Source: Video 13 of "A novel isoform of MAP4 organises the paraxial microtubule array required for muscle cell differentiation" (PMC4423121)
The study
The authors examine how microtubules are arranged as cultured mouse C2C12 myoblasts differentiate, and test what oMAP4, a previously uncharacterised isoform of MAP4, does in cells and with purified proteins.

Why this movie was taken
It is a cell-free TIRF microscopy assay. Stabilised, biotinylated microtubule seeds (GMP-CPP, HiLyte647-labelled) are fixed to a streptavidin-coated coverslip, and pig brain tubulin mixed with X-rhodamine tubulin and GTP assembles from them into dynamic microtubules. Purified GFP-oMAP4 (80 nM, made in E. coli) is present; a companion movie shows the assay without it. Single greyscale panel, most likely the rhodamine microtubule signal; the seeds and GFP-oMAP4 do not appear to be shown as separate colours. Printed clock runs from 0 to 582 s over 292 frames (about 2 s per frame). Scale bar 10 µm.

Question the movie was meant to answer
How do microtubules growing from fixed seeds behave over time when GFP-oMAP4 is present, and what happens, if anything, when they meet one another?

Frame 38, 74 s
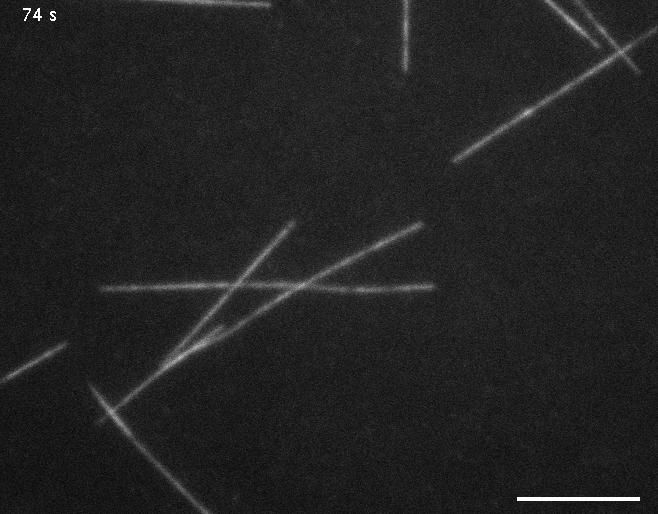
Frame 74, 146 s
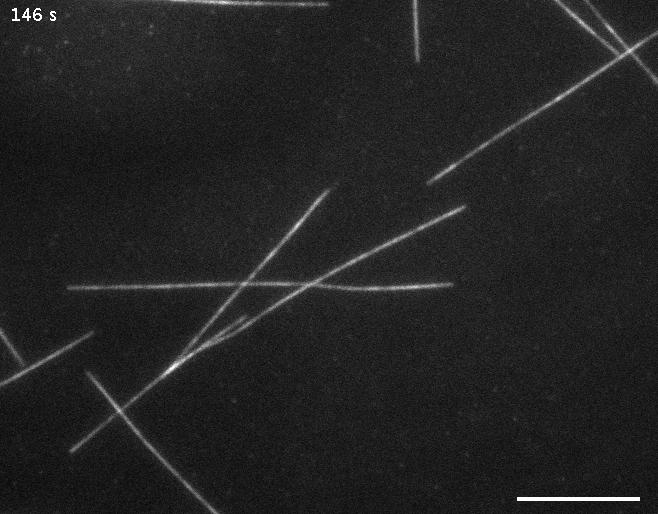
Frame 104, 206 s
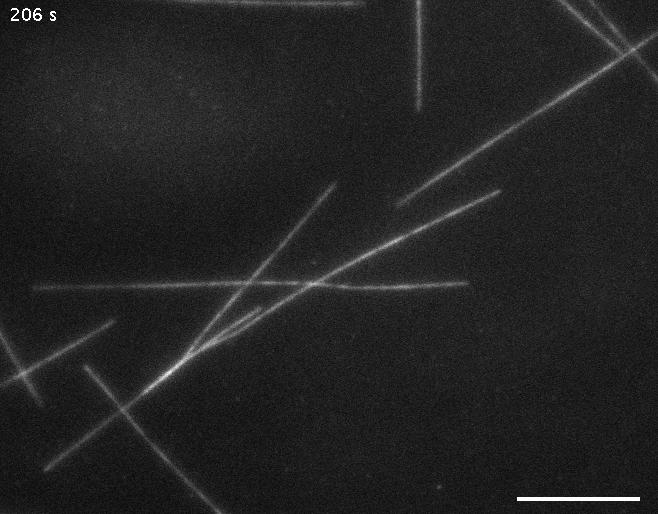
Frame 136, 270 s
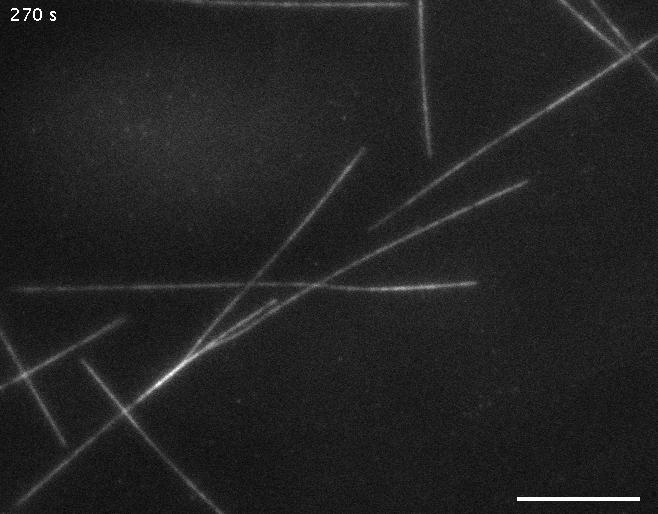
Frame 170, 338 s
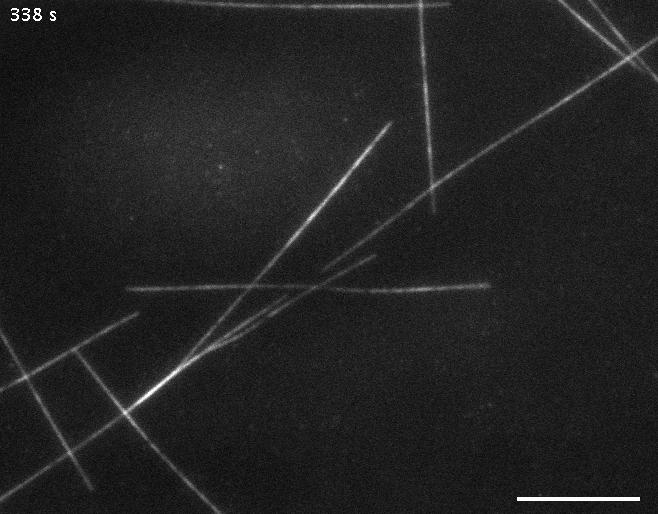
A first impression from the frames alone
Motor-free lengthwise slip that increases overlap. Seen: the steep microtubule's outer tip is almost in the same place at 148 and 206 s although other fast ends keep growing, while the bright overlap becomes longer and stronger. The notes place a 1.6 µm overlap jump at 164-168 s and an outer-tip fall-back above 1 µm. Established: passive cross-linkers can favour greater overlap without motors. Inference: oMAP4 may pull a weakly anchored microtubule into longer overlap. Alternative: partial shrinkage of the outer tip plus sudden capture of a hidden lower end.

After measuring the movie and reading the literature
Apparent microtubule slip without lengthwise movement
In one event on one microtubule, a sudden gain of nearly 2 µm of overlap with its neighbour looked like sliding, but the microtubule's fluorescent speckles stayed in place, so an end more likely came into view and was laid alongside its neighbour.

Two tests could not be run: the seed channel is absent, and height was not recorded. What follows is one event on one microtubule.

Passive cross-linkers can draw filaments into longer overlap without motors, so a sudden gain in overlap as the far tip falls back would matter in this motor-free oMAP4 assay. The question is whether the filament moved lengthwise.

Something abrupt happens. The overlap edge stands at 4.4-4.5 µm from a fixed crossing until frame 81 (160 s) and near 3 µm soon after. It is the only change above 1 µm within 6 frames on this bundle in frames 25-150. The steep filament's half-height tip falls from 10.1 to 8.2-8.8 µm.

A sliding filament would carry its speckles. Before and after, they match at zero displacement (r=0.50), not at -1.6 µm (r=-0.06). Bootstraps put 93-94% of peaks at zero and 1% near -1.6; an injected slip is recovered in 86-97%. A pre-event template matches within 0.2 µm of zero in 6 of 6 overlapping windows during and after the event. The weak point is the outer part, where alone only 42% of peaks fall near zero, and a stronger peak lies at the edge of the search range; the inner part carries the result.

The tip dims rather than retreating as a body: its faint edge drops by at most 0.9 µm, and half-height length returns by 1.5 µm in 4 s, against growth of about 0.05 µm/s. The new overlap brightens in place over about 12 s.

I infer that a lower end outside the thin TIRF layer was laid along its neighbour. Its later growth extrapolates to its starting position, although the visible edge had decelerated. Tilting over the horizontal microtubule is attractive but mixed: the new stretch brightens as the outer parts dim (r=-0.64 and -0.90), yet bundle light does not follow the tip (r=0.02), its drop comes earlier, and the inner steep part barely dims. Illumination drift may inflate these correlations. Whether oMAP4 causes the capture is untested.

The source paper marks this bundle as zippering in Figure 6C; Figure 6 supplement 1 plots lengths only. Motor-free overlap-maximising sliding is reported for anillin on actin. One control pair lengthened gradually by eye, too few to assign an oMAP4 effect. The slip is best read as an imaging-depth effect on reported zippering, with nothing new left.

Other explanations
1. Net axial slip of the steep microtubule: about 6%. For: overlap gain and half-height tip retreat are similar in size (about 1.5-1.9 µm) and simultaneous. Against: fixed speckles. Reservation: the outer part alone is weakly informative (42% near zero), though it too gives only 1% near -1.6.

2. Outer-tip shrinkage or tapering plus coincidental capture: about 12%. For: tip growth paused around frames 72-80; the 20% edge fell by up to 0.9 µm. Against: the dim segment never disappeared; regaining 1.5 µm of half-height length in 4 s compares with growth of about 0.05 µm/s.

3. Axial slip of the short third filament: under 5%. It remains traceable to 11.8 µm in frames 78-110 without retreat, and a triple edge persists near 4.3 µm. Its exact tip position was not tracked.

4. Very fast end growth: under 3%. It would need about 1.5 µm in about 10 s, and the stretch brightens in place.

5. Splice, stage jump or defocus as the whole cause: under 3%. Registration is smooth through frames 75-95 apart from 0.25 px at frame 87. Slight defocus near 86-88 and drifting illumination do affect the intensities.

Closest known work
Nearest, opened: PMC4423121 (source). Same movie and bundle, reported as zippering. What is left beyond it is only a description of 1 abrupt end capture and the negative speckle test; nothing biologically new.
PMC8319318 (opened): anillin slides actin filaments without motors to maximise overlap, and cites diffusible microtubule crosslinkers as analogous. Same mechanism as the first reader proposed; differs in being actin with real sliding, whereas here speckles stay fixed.
PMC3578873 (opened): MAP65 bundles growing from seeds in TIRF; bundle dynamics, no matching slip in passages read.
PMC6200392, PMC5992172 (abstracts only): motor-driven sliding of crosslinked microtubules.
Ase1 entropic-force papers did not come up in searches and are a lead from memory only.

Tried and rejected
Single-frame kymograph: too noisy for speckles. Ten-frame correlations over 1-7 µm: several spurious peaks (2.09 µm r=0.61, -2.7 µm r=0.48, vs 0.32 near zero), low reliability; replaced by 20-frame averages on both sides of the crossing, then a 40-frame template. A post-event template gave r=0.20-0.50 with peaks at 0.2-0.3 µm, again no micron-scale shift. Horizontal microtubule drift control: one of two stretches failed. See-saw as a firm mechanism: downgraded after mixed correlations. Video 12 threshold edge: contaminated by a crossing filament. Video 14 as a sliding control: not comparable, not measured.

